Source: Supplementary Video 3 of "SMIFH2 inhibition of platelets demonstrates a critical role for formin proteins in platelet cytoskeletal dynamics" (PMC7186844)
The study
The authors treat mouse and human platelets with SMIFH2, a small molecule that inhibits the FH2 domain of formins (proteins that assemble linear actin filaments), and examine platelet shape, actin and microtubules at rest and on adhesive surfaces.

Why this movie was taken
It is one of two example time-lapses of treated platelets, to be compared with two of control platelets. A platelet from a Lifeact-GFP mouse, loaded with SiR-tubulin and pretreated with 5 µM SMIFH2, is filmed on a fibrinogen-coated coverslip in a single focal plane. After a title card there are four panels: upper left, merge, with Lifeact-GFP in green (the tubulin colour is not stated); upper right, Lifeact-GFP (F-actin); lower left, SiR-tubulin (microtubules); lower right, DIC (morphology). The clock in the merge reads 29:55 at the end, probably min:sec, though the legend does not say. No scale bar is seen in the frames checked.

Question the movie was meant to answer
How do the shape, F-actin and microtubules of a SMIFH2-treated platelet behave over time on fibrinogen?

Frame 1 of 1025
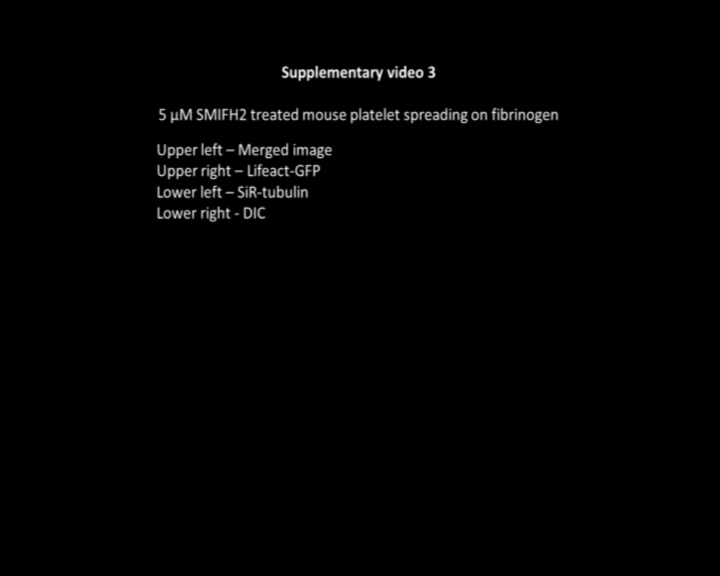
The system is a single mouse platelet, an anucleate cell fragment that patrols the blood as a thin disc and must rebuild its shape within minutes when it meets an adhesive surface. At rest, a marginal band of coiled microtubules supports the disc from within its rim, while a spectrin and actin network braces the membrane. From other work, integrin αIIbβ3 binding to immobilised fibrinogen signals through Src-family kinases and Syk to drive actin assembly. Arp2/3 builds branched networks for lamellipodia and actin nodules, formins such as mDia1 and DAAM1 elongate linear filaments for filopodia and bundles, and myosin II pulls on the result. The marginal band is meanwhile compressed, coiled or reorganised; formins can also bind and stabilise microtubules.

SMIFH2 at 5 µM should therefore test whether formin activity is needed for spreading, for actin organisation, and for microtubule remodelling. Lifeact-GFP will report F-actin and SiR-tubulin the microtubules, though SiR-tubulin is a taxane-based probe that may itself stabilise them, and SMIFH2 can also inhibit some myosins.

The platelet's state is still unknown: this frame is only the title card, which confirms the treatment and fibrinogen surface but shows no cell.

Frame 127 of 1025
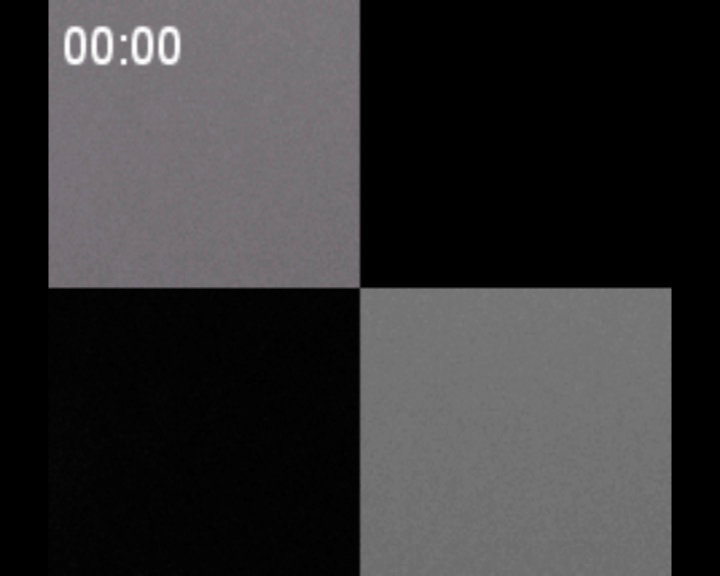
At 00:00 no platelet has yet reached this patch of fibrinogen: the DIC panel shows bare coverslip, and neither Lifeact-GFP nor SiR-tubulin gives any signal above background. The platelet is presumably still suspended in the medium above the single focal plane, so recording seems to begin before contact.

That matters for the question. If the platelet settles here later, its landing will give a start point for adhesion, and the first F-actin and microtubule patterns will show the state it arrived in after SMIFH2 pretreatment, before integrin αIIbβ3 signalling from fibrinogen has had long to act. The clock therefore measures time since filming began, not time since adhesion, and any spreading delay should be counted from touchdown. Nothing can be said yet about the drug's effect, because an empty field reflects when and where a platelet happens to settle.

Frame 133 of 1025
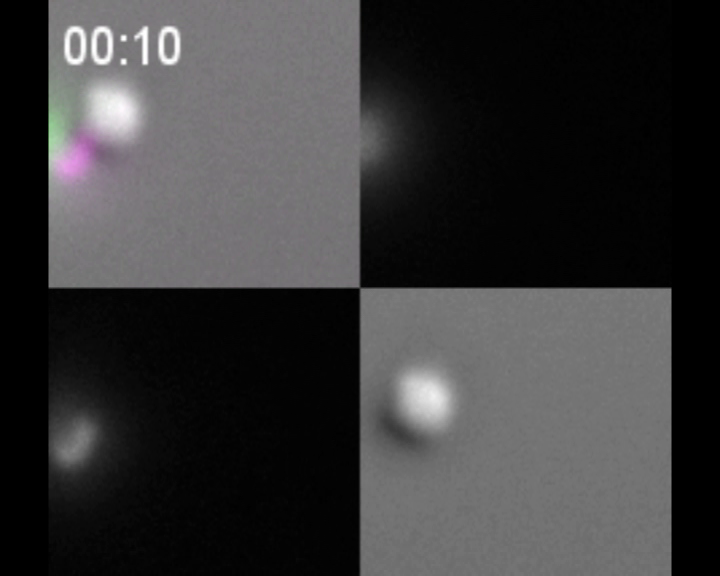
The platelet is now arriving but has not yet anchored: it drifts in from the side between 00:05 and 00:10, too fast for crawling, so fluid flow or settling is probably carrying it, with any integrin αIIbβ3 bonds to fibrinogen too few or too weak to hold it. Lifeact-GFP, SiR-tubulin and the DIC body lie progressively further along its path, which most likely means the channels were captured one after another while the platelet moved, not that actin and microtubules have separated within it.

In DIC the platelet is compact and blurred, with no visible filopodia or lamellipodium. SiR-tubulin forms a short, slightly curved bar, suggesting that polymerised microtubules persist after SMIFH2 pretreatment, perhaps as a marginal band seen obliquely or edge-on. Lifeact-GFP is a diffuse glow, too defocused to reveal F-actin organisation. Stable adhesion, and so the start of any spreading response, still lies ahead.

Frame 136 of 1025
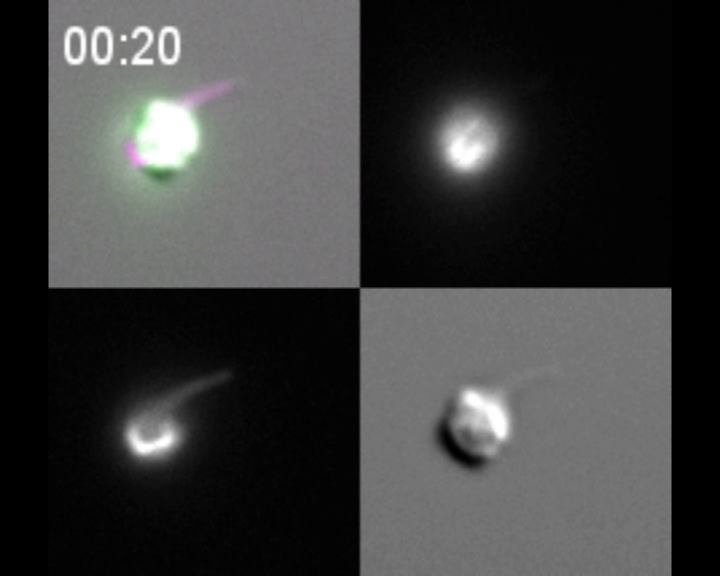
The platelet now appears to be catching on the fibrinogen: its drift slows sharply between 00:15 and 00:20, the channels nearly realign and the body sharpens, consistent with first integrin αIIbβ3 bonds, though firm anchorage is unproven. SiR-tubulin now shows a small ring, brighter on one side, which supports the earlier idea that the bar was a marginal band seen edge-on. The band has survived SMIFH2 pretreatment and is probably turning toward the coverslip.

The platelet also carries a curved tail longer than its body, rich in microtubules, faint in DIC and with almost no Lifeact-GFP, so it looks more like a proplatelet-type shaft than an actin-based filopodium. It probably existed before landing and swung into focus, because microtubules rarely grow that far in five seconds; the earlier "compact" description therefore missed it. Whether the drug caused it is unknown. Brighter, streaked Lifeact-GFP reveals internal F-actin, but focus prevents reading this as new assembly. No lamellipodium is visible yet.

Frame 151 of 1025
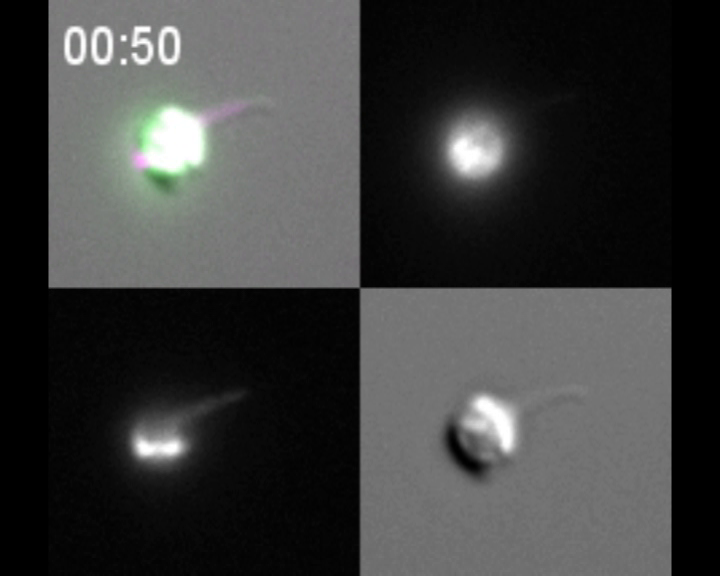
The platelet stays in place but is still settling rather than spreading: it shifts only a small fraction of its width in 30 seconds, carrying its tail along, which suggests a weak tether to fibrinogen. In DIC the body keeps its rounded shape and has no lamellipodium or new filopodia.

The marginal band changes most, passing from an open ring through a shallow U to a short bar bright at both ends, as expected when a ring is seen edge-on. The band therefore seems to be tilting away from the coverslip plane, not toward it as I suggested, although folding or compression remains possible in one focal plane.

The tail persists with its microtubules, arguing for a stable, pre-existing extension. Faint Lifeact-GFP now appears along it as the body sharpens, so it probably contains some actin or unbound reporter that defocus had hidden. Internal Lifeact-GFP patches rearrange, but tilt and focus could explain that. In the two control movies, the platelets caught around landing put out several thin filopodia within about 40 seconds, so the smooth margin here already differs from theirs, though so few platelets cannot pin this on SMIFH2.

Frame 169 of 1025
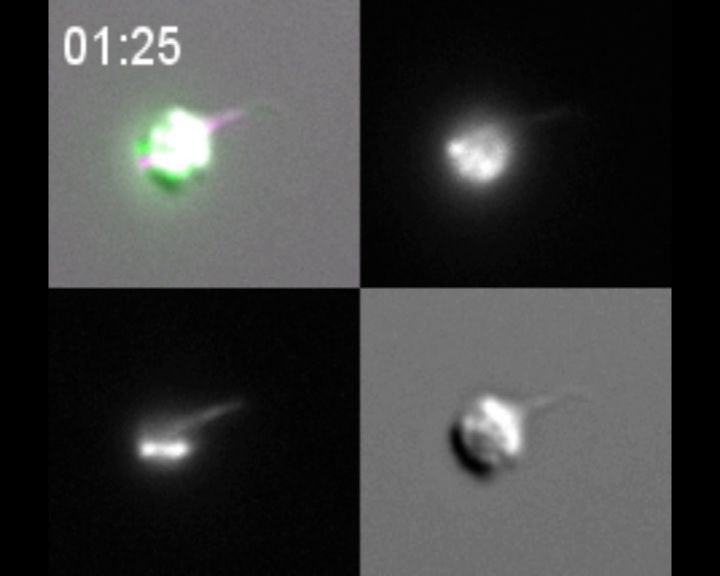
The platelet is beginning to organise F-actin at one edge while remaining tethered, rounded and unspread. Between 00:50 and 01:25, a broad Lifeact-GFP patch gradually resolves into a compact knob protruding slightly from the margin opposite the tail. The knob strengthens over successive time points, so it is more than flicker. It could be a short protrusion or actin-rich focus built by Arp2/3 or by formin activity that escaped SMIFH2. Rotation carrying an existing patch to the rim is equally possible, because DIC shows no distinct new projection there.

The marginal band narrows into a straighter bar with bright ends, favouring a nearly edge-on ring, though compression is not excluded. With the platelet tipped this way, its contact with fibrinogen is probably still small.

The tail persists, but SiR-tubulin stops short of the tip seen in DIC and Lifeact-GFP. Its microtubules may therefore occupy only the proximal part, refining my earlier picture of a microtubule-filled shaft, although the distal end may be out of focus.

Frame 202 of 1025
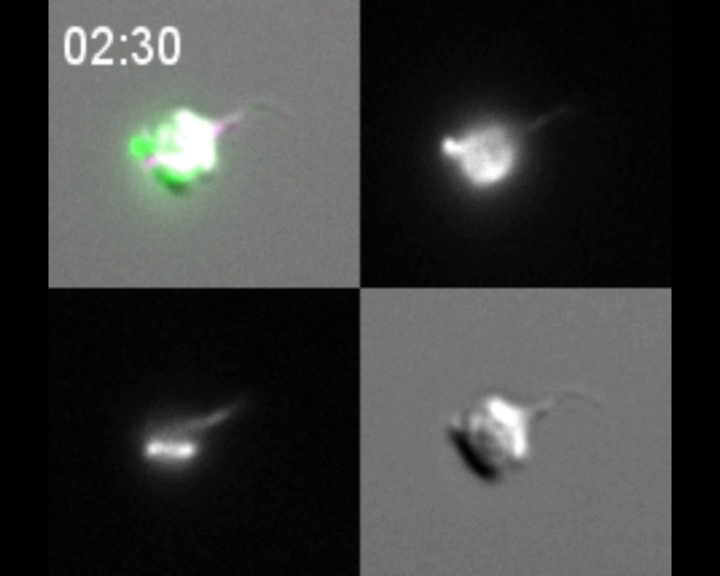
The platelet is pushing out a short, F-actin-rich protrusion while its body stays rounded and unspread. The Lifeact-GFP knob gradually gains a narrower neck and a bright, blunt tip, and by about 02:20 DIC also shows a small projection there. This makes my earlier alternative, rotation of an existing patch to the rim, less likely. The body and marginal band shift slightly away from the tip, so part of the lengthening may be the body moving back from a tip that is perhaps held on fibrinogen.

SMIFH2 has therefore not abolished local actin-based protrusion in this platelet. Arp2/3 or residual formin activity could assemble the filaments; an actin-lined bleb is also possible, and Lifeact-GFP cannot distinguish them.

The microtubules take little visible part: the SiR-tubulin bar keeps its length beside the protrusion without visibly entering it, consistent with a band still seen edge-on. The tail persists and bends, suggesting it is flexible and largely unattached.

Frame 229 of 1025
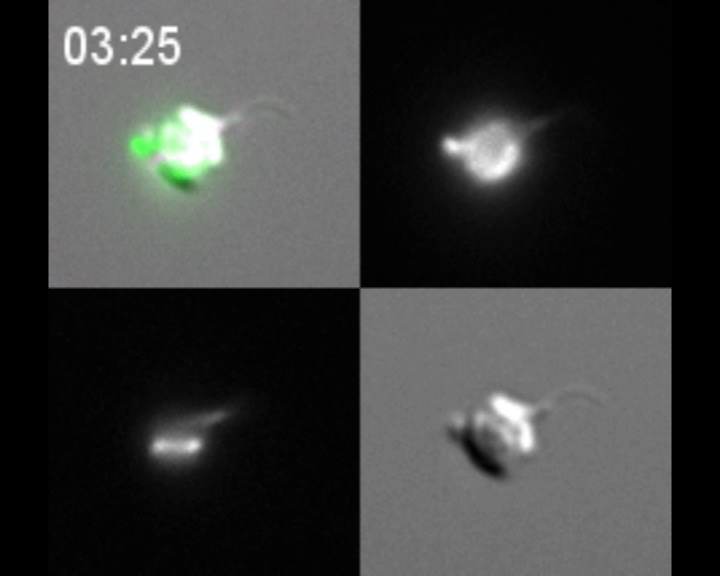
The platelet seems to be held by its actin-rich protrusion while the rest of the body shifts slightly and stays unspread. The bright Lifeact-GFP tip stays put between 02:30 and 03:25 as the body and microtubule bar move a little away from it. This supports the earlier idea of a tip held on fibrinogen, probably through integrin αIIbβ3, and means that the slightly longer neck need not reflect new filament growth at the tip.

F-actin also becomes more distinct along the body margin away from the knob: from about 03:10 Lifeact-GFP forms a brighter crescent there, around a dimmer centre. The cortex may be gaining or concentrating filaments, but a small tilt could bring the same rim into focus, and DIC shows no lamellipodium beyond it.

The SiR-tubulin bar keeps its length and bright ends, so the marginal band shows no clear compression or disassembly. The tail also persists. Three minutes after landing, adhesion has still not led to spreading, whereas platelets caught around landing in the two control movies had many filopodia, joined by flat lamellipodial sheets by about two to four minutes, and had folded their marginal bands. The difference fits an effect of SMIFH2, but two control platelets cannot establish it.

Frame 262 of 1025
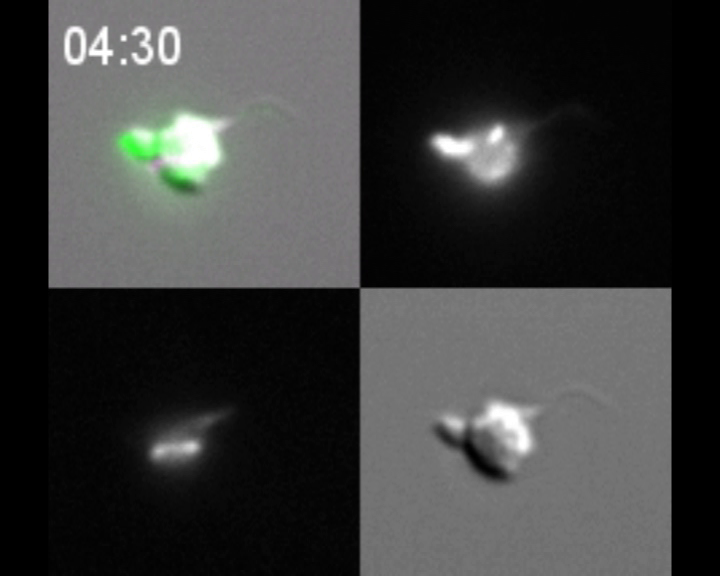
The platelet has moved from holding on to actively protruding. The knob changes little until about 03:50, then brightens at its tip, and from 04:10 it lengthens and thickens outward while the body stays almost still. DIC now shows it as a distinct blunt lobe. This advance is therefore new extension, and the tip I described as held is no longer stationary. Lifeact-GFP fills the lobe and its neck, favouring actin-driven growth over a simple fluid-filled bleb. The stubby form resembles a small pseudopod more than a slender filopodium; Arp2/3 branching despite SMIFH2 is plausible but untested.

A second F-actin focus appears near the tail base at about 04:10 and strengthens to 04:30. It could be an actin nodule or another protrusion beginning, so actin activity is no longer confined to one site. The dimming crescent opposite may reflect redistribution or focus.

The SiR-tubulin bar tilts slightly but keeps its length and stays out of the lobe, so protrusion proceeds without visible microtubule entry.

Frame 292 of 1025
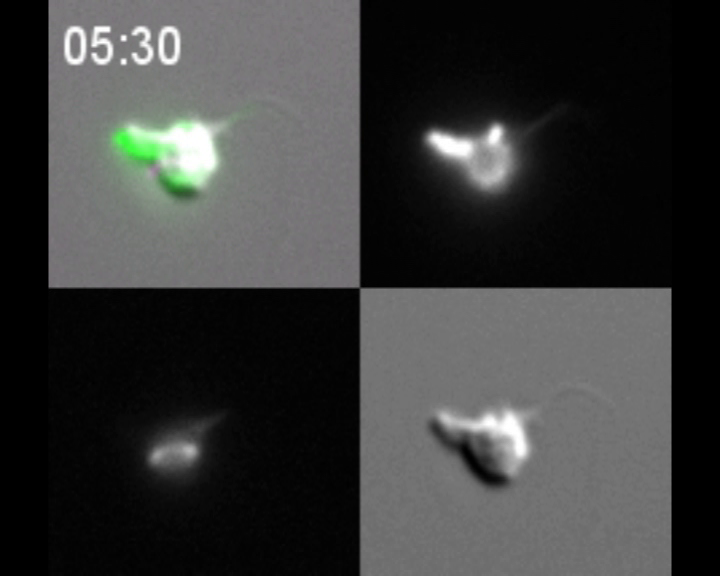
The platelet is consolidating its first protrusion while a second one seems to emerge and the body begins to slide away from both. In DIC, the groove between the blunt lobe and the body fills in by about 05:00, leaving a continuous, broad-based arm that Lifeact-GFP labels brightly along its length. The tip still advances, but more slowly than before 04:30. Over the same minute the far edge of the body retreats by about as much, so the arm lengthens as much by body movement as by growth at its tip. Cytoplasm and F-actin have probably widened the neck, although it could also have come into focus.

The second F-actin focus has persisted and by 05:30 stands out from the margin as a short stub, with a small matching bump in DIC. This favours a protrusion beginning over an internal actin nodule. Two stubby projections with no lamellipodium suggest local actin assembly rather than coordinated spreading.

The microtubule bar opens into a shallow arch or narrow ring of similar length. Its brighter edge now faces the arms, whereas at landing it faced away from them, so the body has probably rolled on past the edge-on position rather than tipped back the way it came. The weaker SiR-tubulin signal continues a smooth decline that began at landing, which fits bleaching and does not establish disassembly.

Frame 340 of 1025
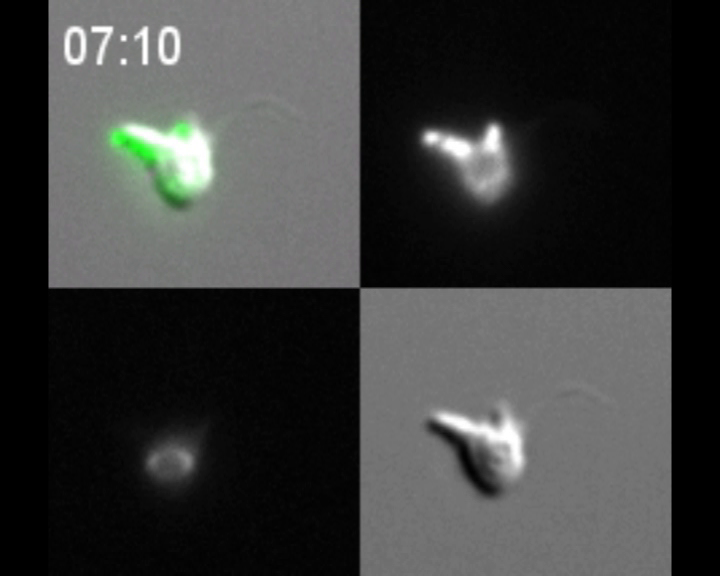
The platelet now holds two actin-rich arms while its body shifts slightly away from them, still without spreading. Both Lifeact-GFP tips stay almost in place as the body and marginal band move back, so much of the arms' apparent lengthening probably comes from body displacement rather than new growth at the tips. The first arm, slightly hooked in DIC at 05:50, is straight and tapered by 06:35, as if under tension. By 06:50 its F-actin separates into a bright tip and a stronger proximal stretch, which could reflect local bundling, adhesion sites or uneven focus. The second stub persists and becomes clearer in DIC, confirming a real protrusion.

SiR-tubulin changes from an arch to a complete, small oval ring. The marginal band is therefore intact and probably tilting further toward the coverslip plane, and it still does not visibly enter either arm. Tubulin and Lifeact-GFP signals fade in the tail, but DIC still shows its distal arc, so loss of focus or bleaching is likelier than retraction.

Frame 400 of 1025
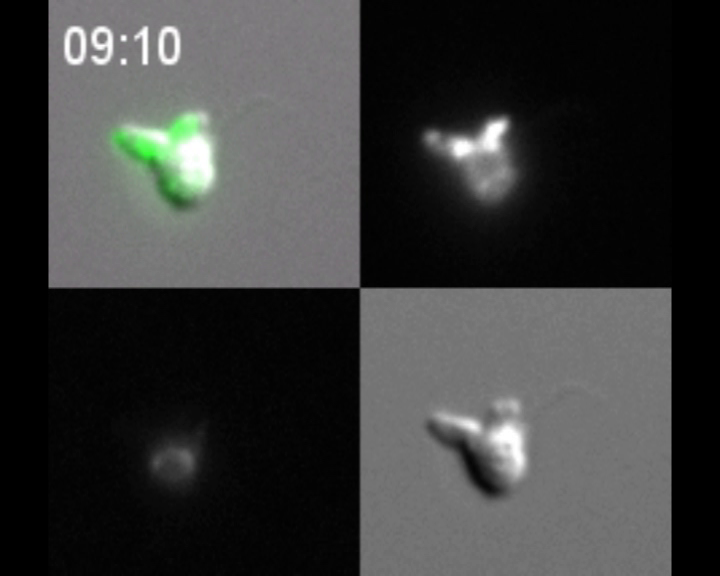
The platelet is shifting its F-actin activity from the first arm to the second while its body stays nearly still and unspread. From about 07:50 the second stub becomes a clear, blunt lobe in DIC. Lifeact-GFP then thickens and lengthens in it, leaning toward the tail by 09:10. With little body movement, local actin assembly probably drives this growth, although some filaments could be redistributed or brought into focus.

The first arm keeps its length, but its tip F-actin dims while a compact focus remains bright near its base. Filaments may be disassembling distally or being drawn inward. The tip could also be leaving focus, but the arm has not retracted.

The marginal band remains a closed oval ring of nearly constant proportions, so its tilt has largely settled. It becomes slightly narrower, by about a tenth, which could be mild contraction or a small rotation; it does not fold. Its smooth dimming without visible breaks fits bleaching, though a gradual loss of microtubules is not excluded. SiR-tubulin still marks the tail base, so proximal microtubules persist there; none clearly enters the neighbouring second arm.

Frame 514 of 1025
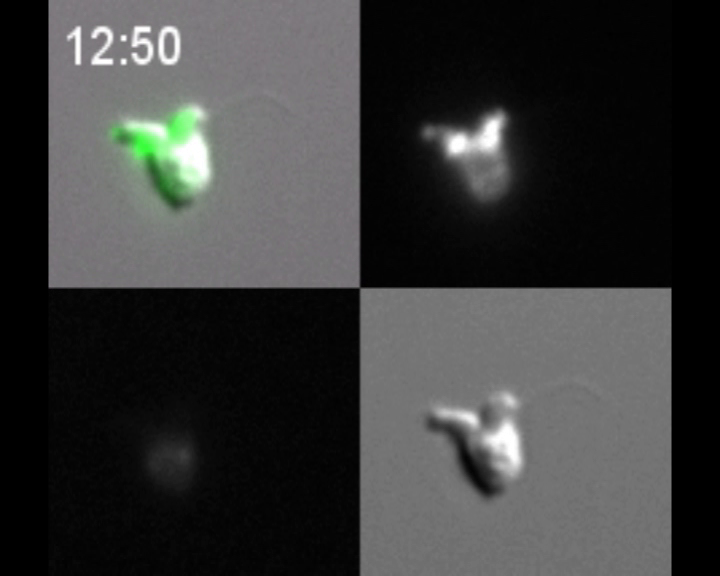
The platelet is remodelling its existing arms rather than adding new ones or spreading. The first arm keeps its reach but thins in DIC from a wedge to a slender finger. Its Lifeact-GFP shrinks to a small, dim tip spot, while the focus at its base persists at much the same size. Filaments are probably turning over distally while the base is maintained, and the steady tip suggests it remains attached. The second arm's dense F-actin expands and straightens until about 10:20, holds for a minute, then shrinks as the arm leans back toward the tail and narrows, so its growth has stalled.

SiR-tubulin loses most of its ring outline and the tail-base signal fades, leaving a body-wide glow with one brighter spot on the rim nearest the tail. The marginal band is therefore still partly detectable at 12:50 but no longer readable as a closed ring. Bleaching may be revealing a residual diffuse signal; defocus or loss of band microtubules could look the same.

No lamellipodium has formed after twelve minutes. In the control movies, all four attached platelets made several thin filopodia, and two had spread into broad sheets within about five minutes. The control bands also dim, yet their folded loops stay sharply outlined.

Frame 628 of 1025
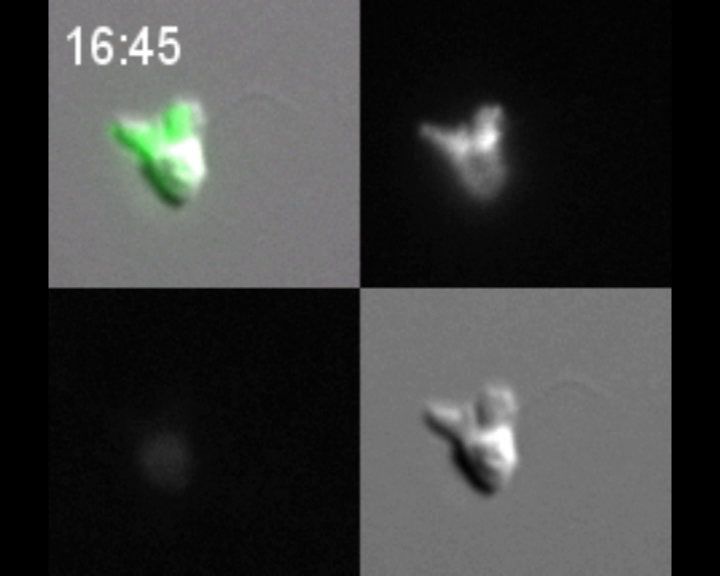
The platelet is redistributing F-actin outward along its first arm while keeping both arms and remaining unspread. The dense focus at that arm's base is compact until about 13:30, then breaks into beads along the arm and loses its densest part by 15:00, while Lifeact-GFP at the tip brightens by about half between 13:10 and 15:40. Base and tip changing in opposite directions rules out bleaching as the sole cause; filaments are probably being disassembled at one place and assembled at another, or carried outward, though a slight tilt could contribute. By 16:45 the tip has dimmed again, leaving a gradient that tapers from a weaker but still visible base focus.

The dense F-actin in the second arm also shrinks and becomes confined mainly to its base, with weaker, patchier signal distally, as the arm widens in DIC into a rounder lobe. Cytoplasm may be filling it without matching actin assembly. The first arm's tip holds its reach as DIC shows the arm broadening again into a wedge, consistent with continued attachment.

SiR-tubulin loses its last rim spot by about 14:30, leaving a featureless, body-wide glow that does not brighten as the rim fades. The movie thus gives no sign of tubulin spreading through the body, but it also cannot show whether the band persists. DIC still shows the tail.

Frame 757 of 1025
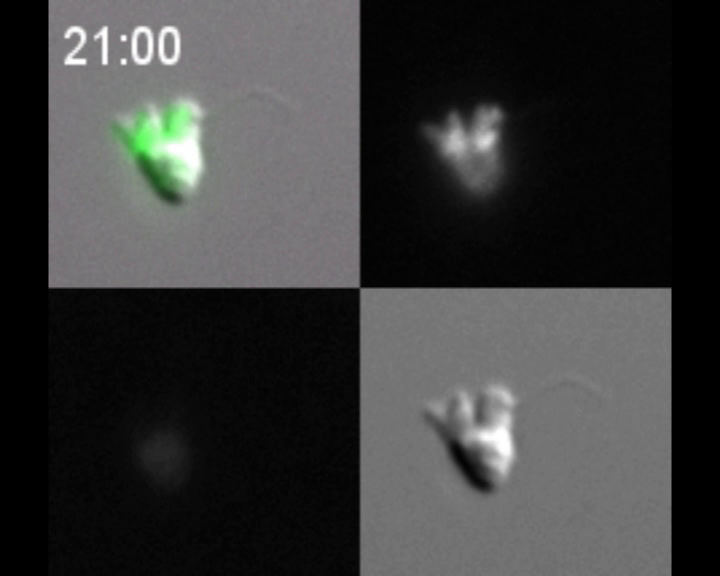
The platelet is starting a third protrusion from the base of the first arm, still without spreading. DIC shows a small bump in the gap between the arms from about 17:20, and the weakened Lifeact-GFP focus beside it sharpens by 18:10 until it nearly matches the second arm's base. An F-actin point rises into the gap from about 18:50, and it is a distinct finger by 21:00, with a matching lobe in DIC. The focus never fully disappeared, so this looks like a persistent zone of actin assembly that strengthens and weakens. Arp2/3 or residual formin activity could drive it, though the broad first arm may instead be splitting in two.

As the new finger rises, F-actin fades from the outer first arm, which thins to a pointed spike but keeps its reach. Filaments or subunits may be shifting to the new site while the tip stays attached, although focus could add to the dimming. The second arm persists with its bright base, so protrusion remains local under SMIFH2.

The tail remains in DIC, and the SiR-tubulin glow still cannot reveal the marginal band.

